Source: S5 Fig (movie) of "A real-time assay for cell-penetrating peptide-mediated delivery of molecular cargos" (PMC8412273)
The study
The authors culture baby hamster kidney (BHK) cells in a flow channel on a heated (37°C) confocal stage, pump in a fluorescent cargo protein with or without a cell-penetrating adaptor, and image the living cells from the start of exposure.

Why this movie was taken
It is one of two files (parts 1 and 2) of the assay with adaptor; which part this is, is not certain. The cargo is maltose binding protein with a calmodulin binding site (CBS-MBP), given with the adaptor TAT-NMR-CaM (TAT peptide fused to naked mole rat calmodulin), 400 nM each. Blue is the nuclear stain NucBlue; red is presumably the dye-labelled cargo (the paper's related still figure uses white and yellow instead). Single field, 40X objective, one focal plane set at the mid-depth of the cells. In the general protocol, protein flows for one minute, stays on the cells during 40 min of imaging, then is washed out for 10–15 min. No clock or scale bar is visible in the supplied frames; the frame interval is not stated.

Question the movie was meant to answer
Does the cargo signal in and around the cells change over time, and if so when and where?

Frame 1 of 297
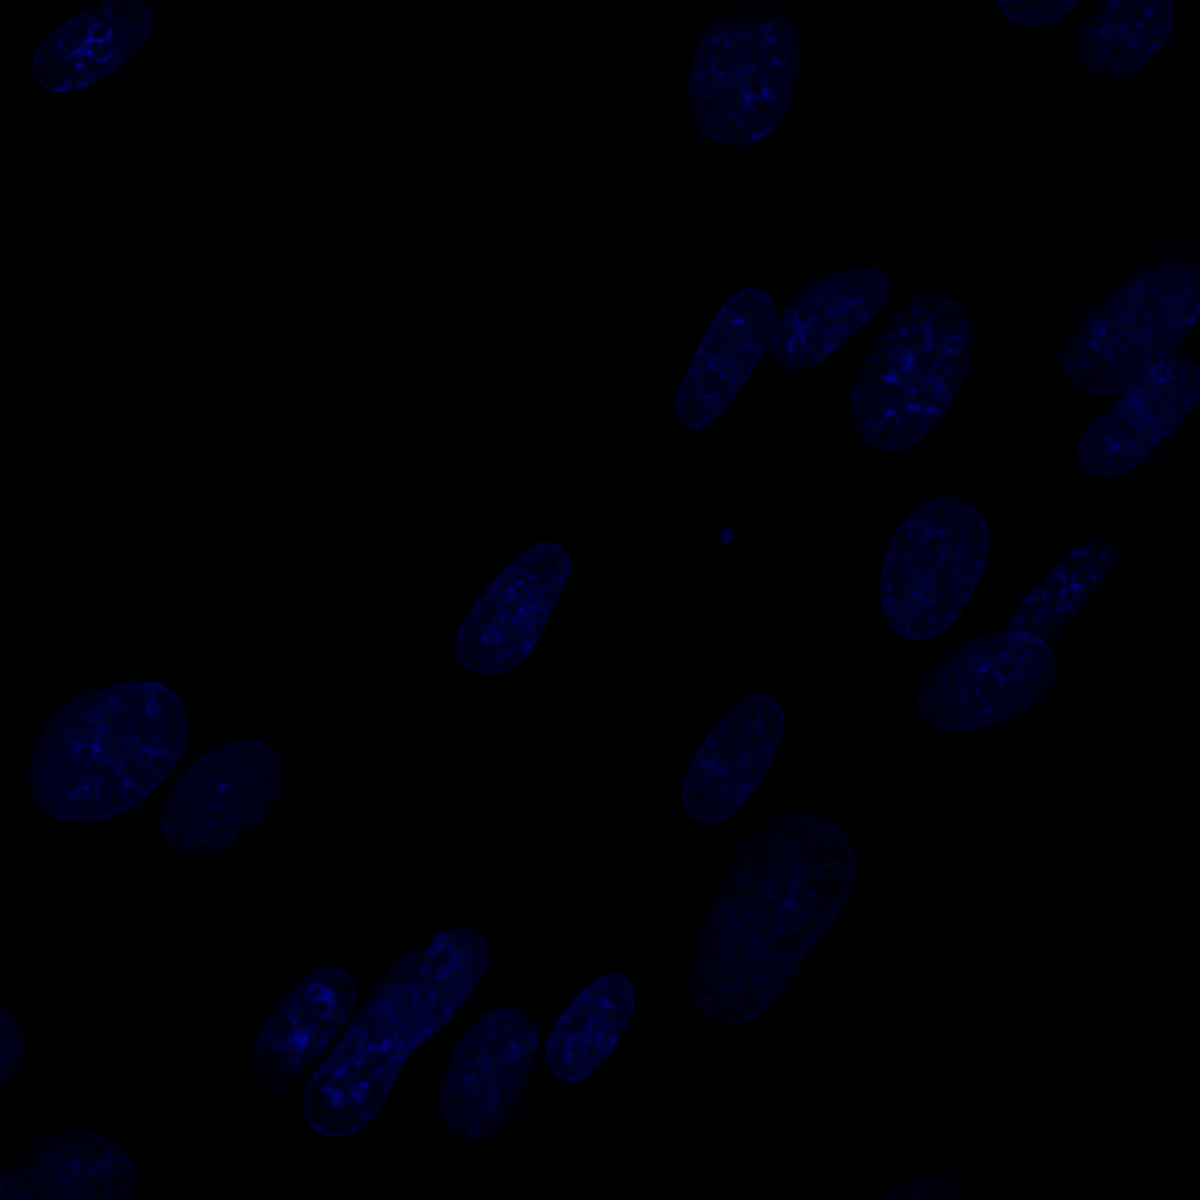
These BHK cells, adherent fibroblast-like cells from hamster kidney, are alive and apparently at rest before any detectable cargo has reached them. Only their DNA is visible: NucBlue marks smooth, oval interphase nuclei with finely textured chromatin and brighter, compact foci, and none shows mitotic condensation or the shrunken, fragmented chromatin of apoptosis. A small DNA-positive body lying apart from the nuclei may be a micronucleus or a remnant of a dead cell. The cytoplasm and plasma membrane are unlabelled, so cell borders must be inferred; many nuclei lie roughly along a shared diagonal, as expected of spindle-shaped neighbours.

The experiment probes how a protein that cannot cross membranes unaided gets in. Calmodulin, when loaded with calcium, grips the binding site on CBS-MBP, while the cationic TAT peptide sticks to anionic surface sugars such as heparan sulfate. In other work, such complexes are mostly endocytosed; falling calcium in early endosomes is thought to loosen calmodulin's grip, freeing cargo that may then escape to the cytosol.

Here neither the medium nor the cells show cargo signal, which suggests that flow has not yet delivered it, though signal below detection is possible. This dark state is the baseline for later uptake.

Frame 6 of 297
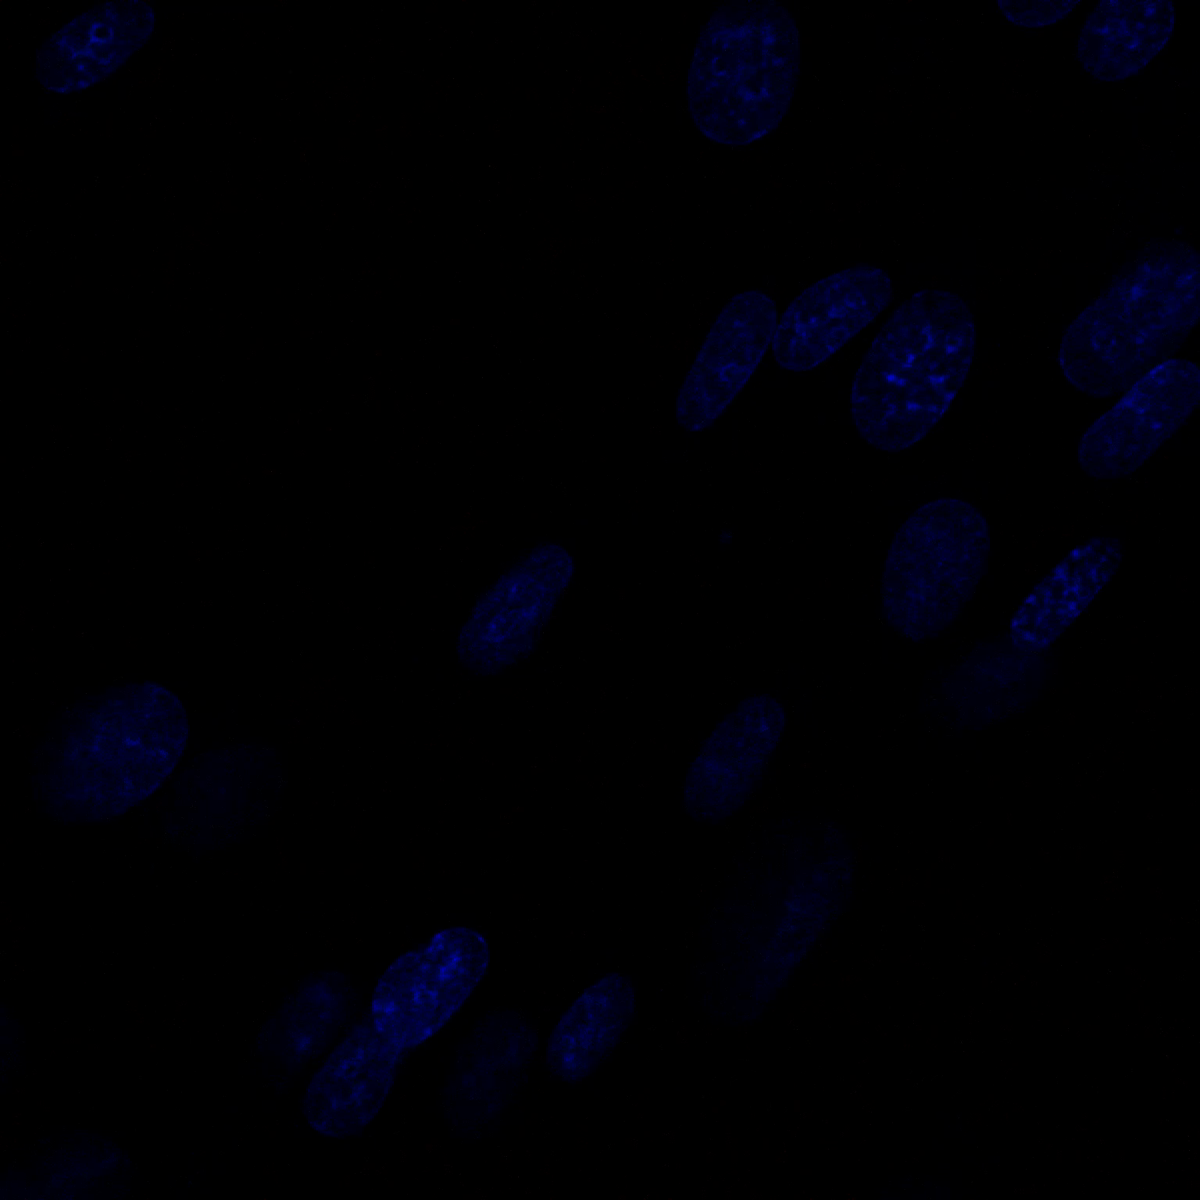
The cells still show no clear cargo signal, at the surface, inside or in the medium, so binding and uptake have not visibly begun. Their nuclei stay in place with interphase chromatin, and nothing suggests division or death.

The nuclei now reveal that these cells sit at different heights. Some fade steadily, including the large pale nucleus and the smaller member of the leftmost pair, while others sharpen, such as the narrow, speckled nucleus beside a fading neighbour. Opposite changes in adjacent cells argue against stain loss or bleaching, and fit a focal plane shifting through the layer. The long, lobed nucleus now resolves into two overlapping nuclei, either from cells lying across one another or from one binucleate cell. The fading nuclei probably belong to flatter cells nearer the glass, with the plane moving upward, but the direction is unproven. Thermal drift or the start of flow could cause it, and later cargo changes must be read against it.

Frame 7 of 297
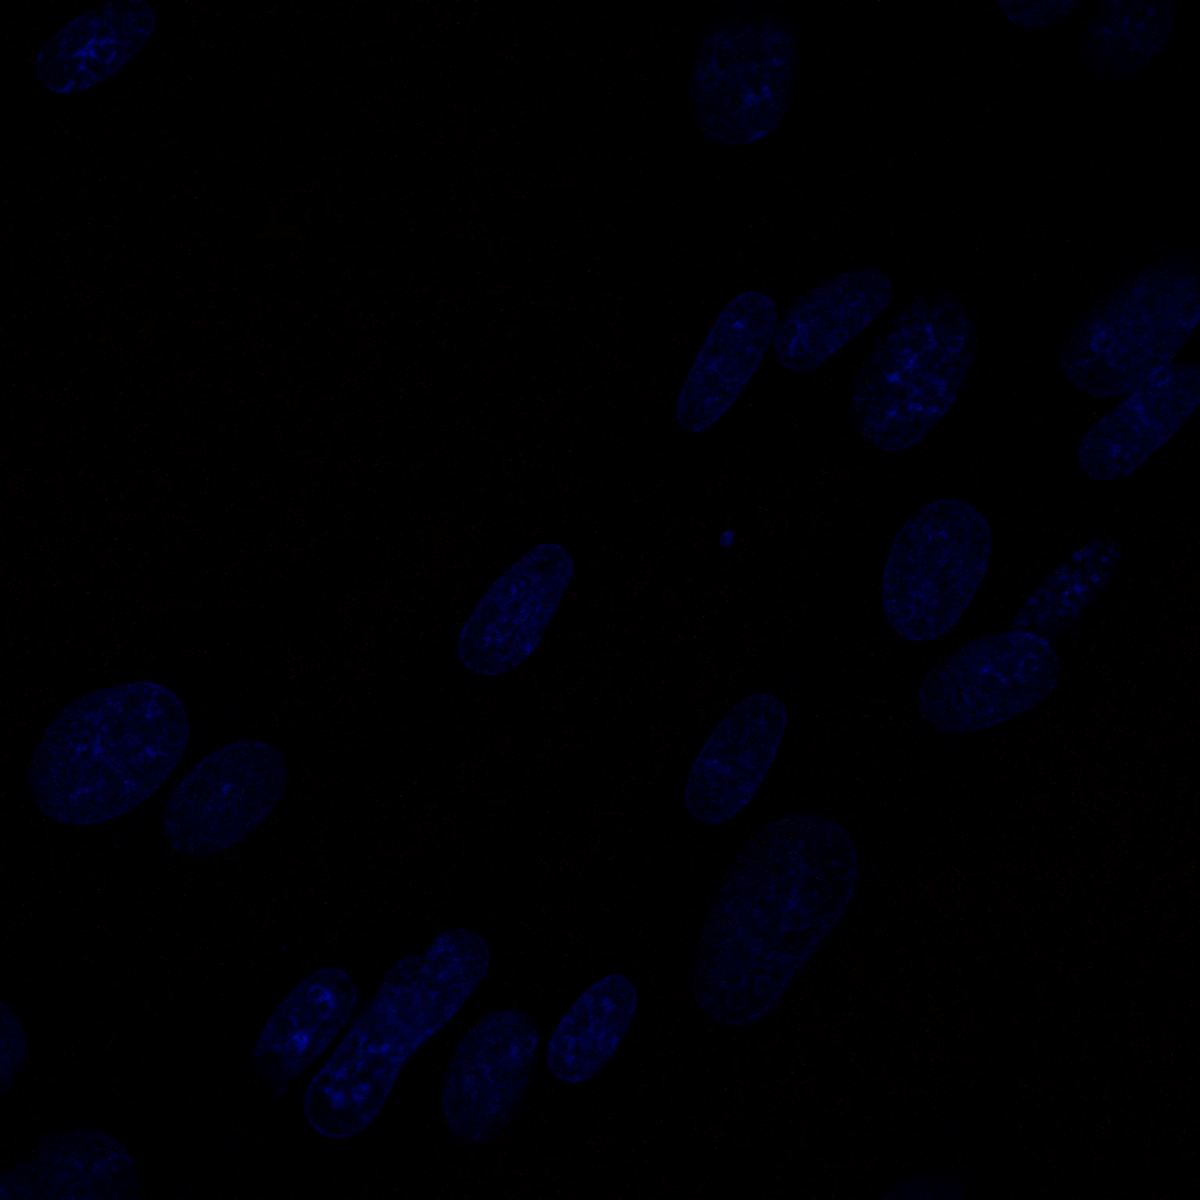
Dissolved cargo is now reaching the BHK cells, and they exclude it. A faint cargo haze appears in the medium within this one frame, strongest in the cell-free areas, while the cell bodies stay dark and begin to stand out as elongated silhouettes around their nuclei. Intact plasma membranes would do this, since the protein cannot cross unaided. No membrane, vesicle or nucleus is marked, so binding and uptake remain undetected.

The nuclei that faded earlier have kept their DNA: the large pale nucleus, the smaller member of the leftmost pair and the one beneath the narrow, speckled nucleus regain smooth outlines and fine interphase chromatin. The speckled nucleus and the one near the upper right corner dim instead. This reciprocal reversal strengthens the focal-shift reading and rules out stain loss as the main cause. Because it coincides with the arrival of cargo, a pressure change flexing the channel as flow starts is a likely cause, though refocusing is possible.

The overlapping pair again looks like one long, lobed nucleus, so its two bodies probably lie at different heights. The small DNA-positive body returns in the same place, so it is probably attached rather than floating.

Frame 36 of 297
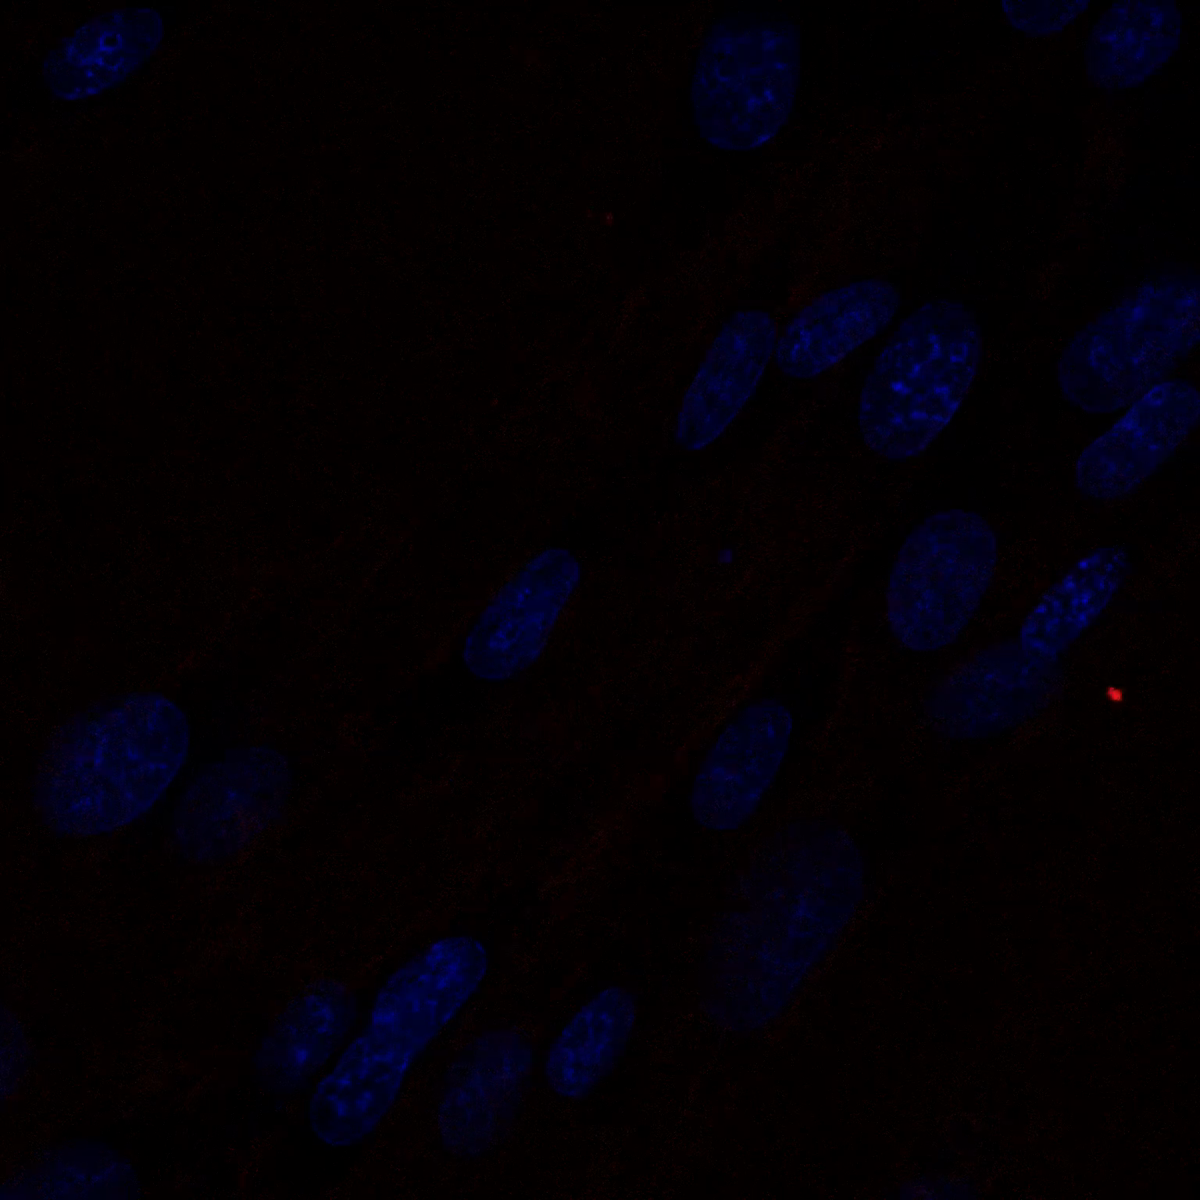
The BHK cells pass from excluding cargo to holding it on their borders. The medium fills within a few frames and is nearly level by frame 10, with cell bodies and nuclei as dark silhouettes, so the cells begin as barriers. From about frames 16–20 weak streaks rise along their long axes. By frame 26 the main streak is about twice as bright as the open medium, so dissolved cargo lying in gaps cannot explain it. TAT holding CBS-MBP on anionic surface sugars fits best, though binding to matrix between cells would look similar. The corridors around many nuclei stay darker than the medium, showing cell bodies that still exclude most cargo, and no nucleus clearly fills.

An intense cargo spot appears near the speckled nucleus by frame 26, is brighter and displaced by frame 28, and nearly still to frame 36. Its abrupt arrival, far brighter than the streaks, suggests a cargo aggregate settling on a cell; a loaded endosome remains possible.

The flatter nuclei dim again, partly recover and fade once more, so focus is still fluctuating; the nuclei's largely shared shift suggests drift, not migration.

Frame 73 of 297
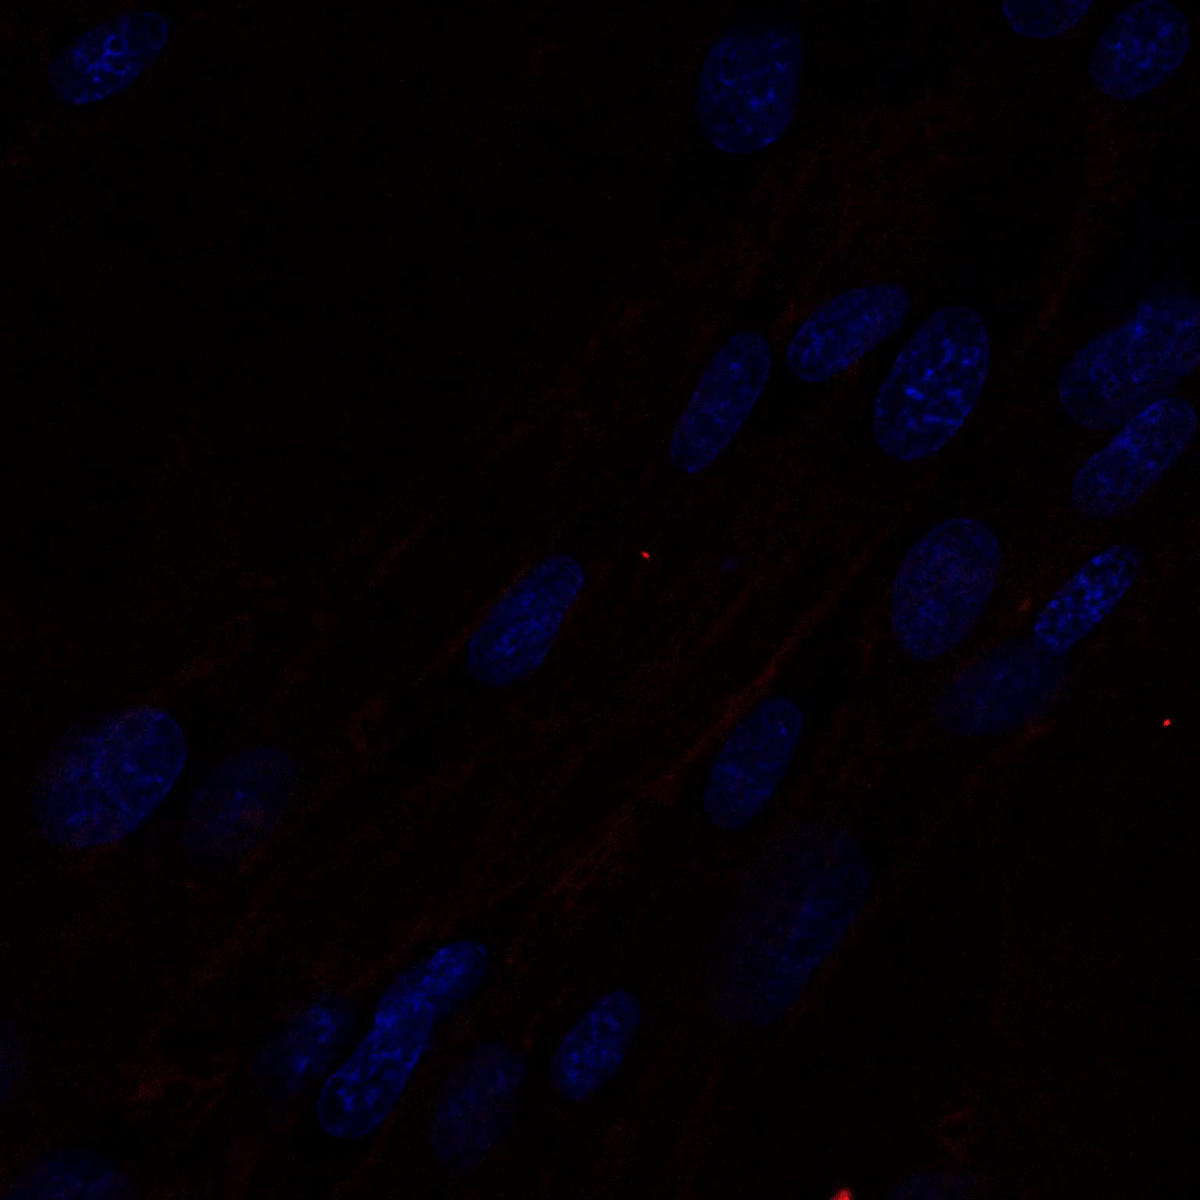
The BHK cells are accumulating more cargo along their borders, most plausibly because TAT keeps tethering CBS-MBP to surface sugars. The long streak beside the central nuclei brightens steadily by about 70% between frames 36 and 73, while the medium stays level and the flatter nuclei fade and recover, so neither focus nor a stronger supply is a likely cause. At frame 73 it is about five times as bright as the medium, so cargo is being concentrated rather than merely filling a cleft between cells. It flanks a dark corridor around a nucleus, a cell body still excluding cargo.

Faint patches beside the speckled nucleus by frame 73 could be early endosomes, but one appearance cannot establish uptake. Cargo haze over the neighbouring oval nucleus has also been building and now exceeds the medium; membrane above or below it is likely, and nuclear entry is unproven.

The intense spot near the speckled nucleus is gone by frame 46. An elongated aggregate lies by the paler nucleus beneath at frames 51–53, and another appears beside the speckled nucleus at frame 61. This weakens my settling interpretation and favours loose, mobile aggregates. Nuclei also shift unequally, one sliding along its long axis, so individual cells or nuclei probably move in addition to drift.

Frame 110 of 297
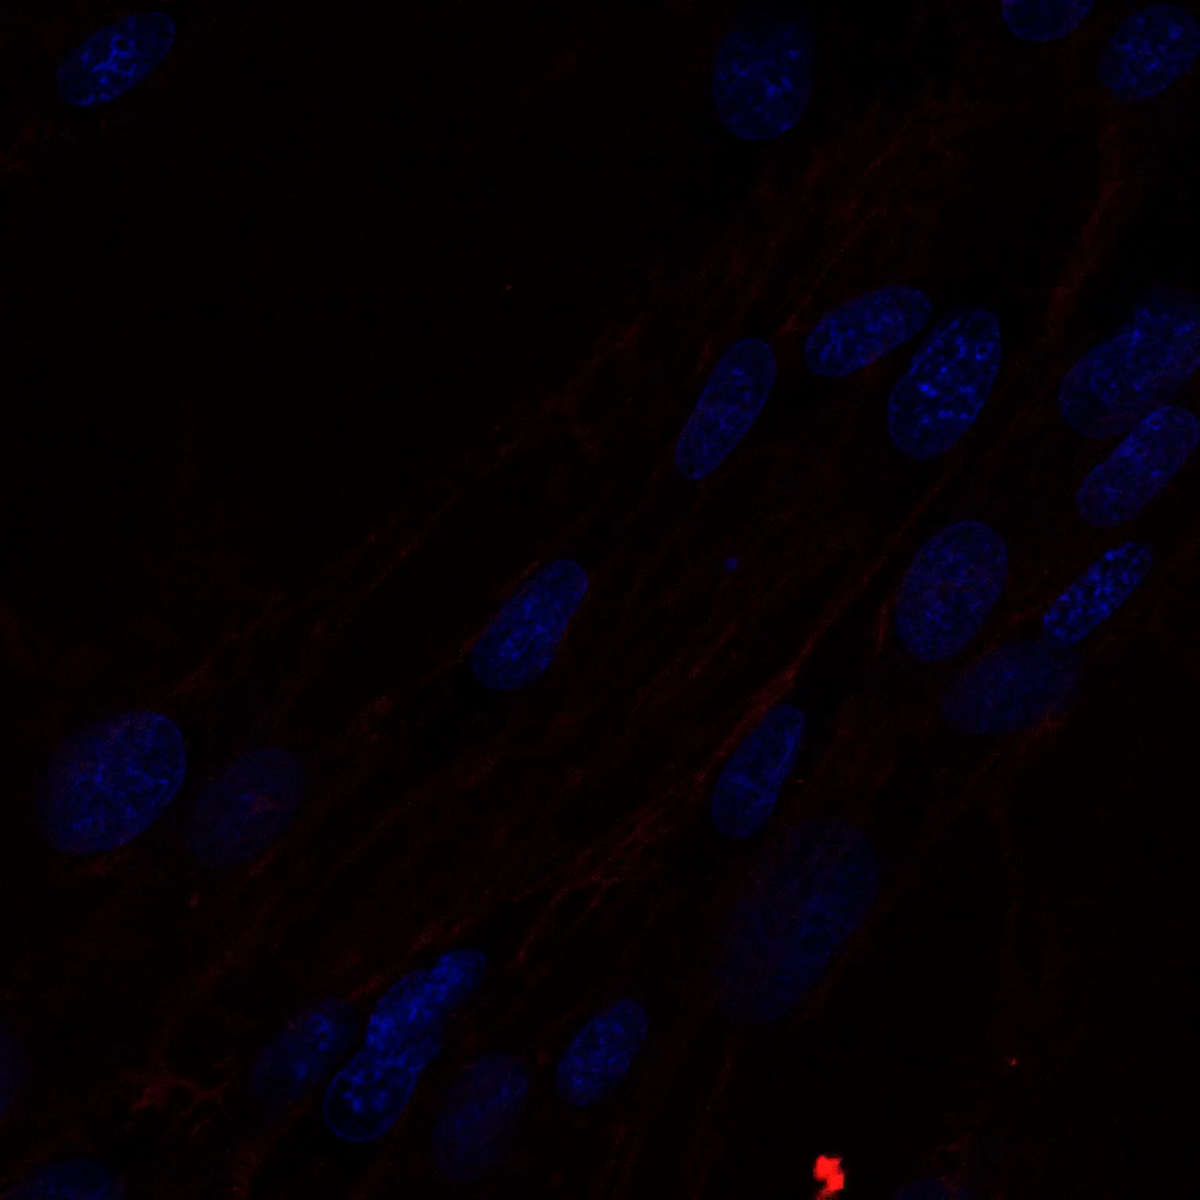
The BHK cells are gradually holding more cargo outside their nuclei, still in a pattern that fits surface binding better than bulk entry. The long streak beside the central nuclei persists and now continues into a fine, branching mesh, with weaker parallel threads across neighbouring cells. TAT probably decorates ruffled membrane edges, though sulfated matrix fibrils between cells could give the same mesh.

At frame 104 the flatter nuclei fade sharply while the streak remains and cargo haze stands out over the oval nucleus beside the speckled one. This favours membrane at another height over nuclear entry. The patches beside the speckled nucleus do not clearly persist, weakening my early-endosome suggestion, and no stable perinuclear vesicle cluster has formed.

Small bright specks vanish within a few frames, as expected of drifting aggregates. A larger cargo clump lingers at the field edge and comes further into view, probably loosely attached. Nuclei still shift unequally, without mitotic or apoptotic chromatin, so there is no overt sign of toxicity.

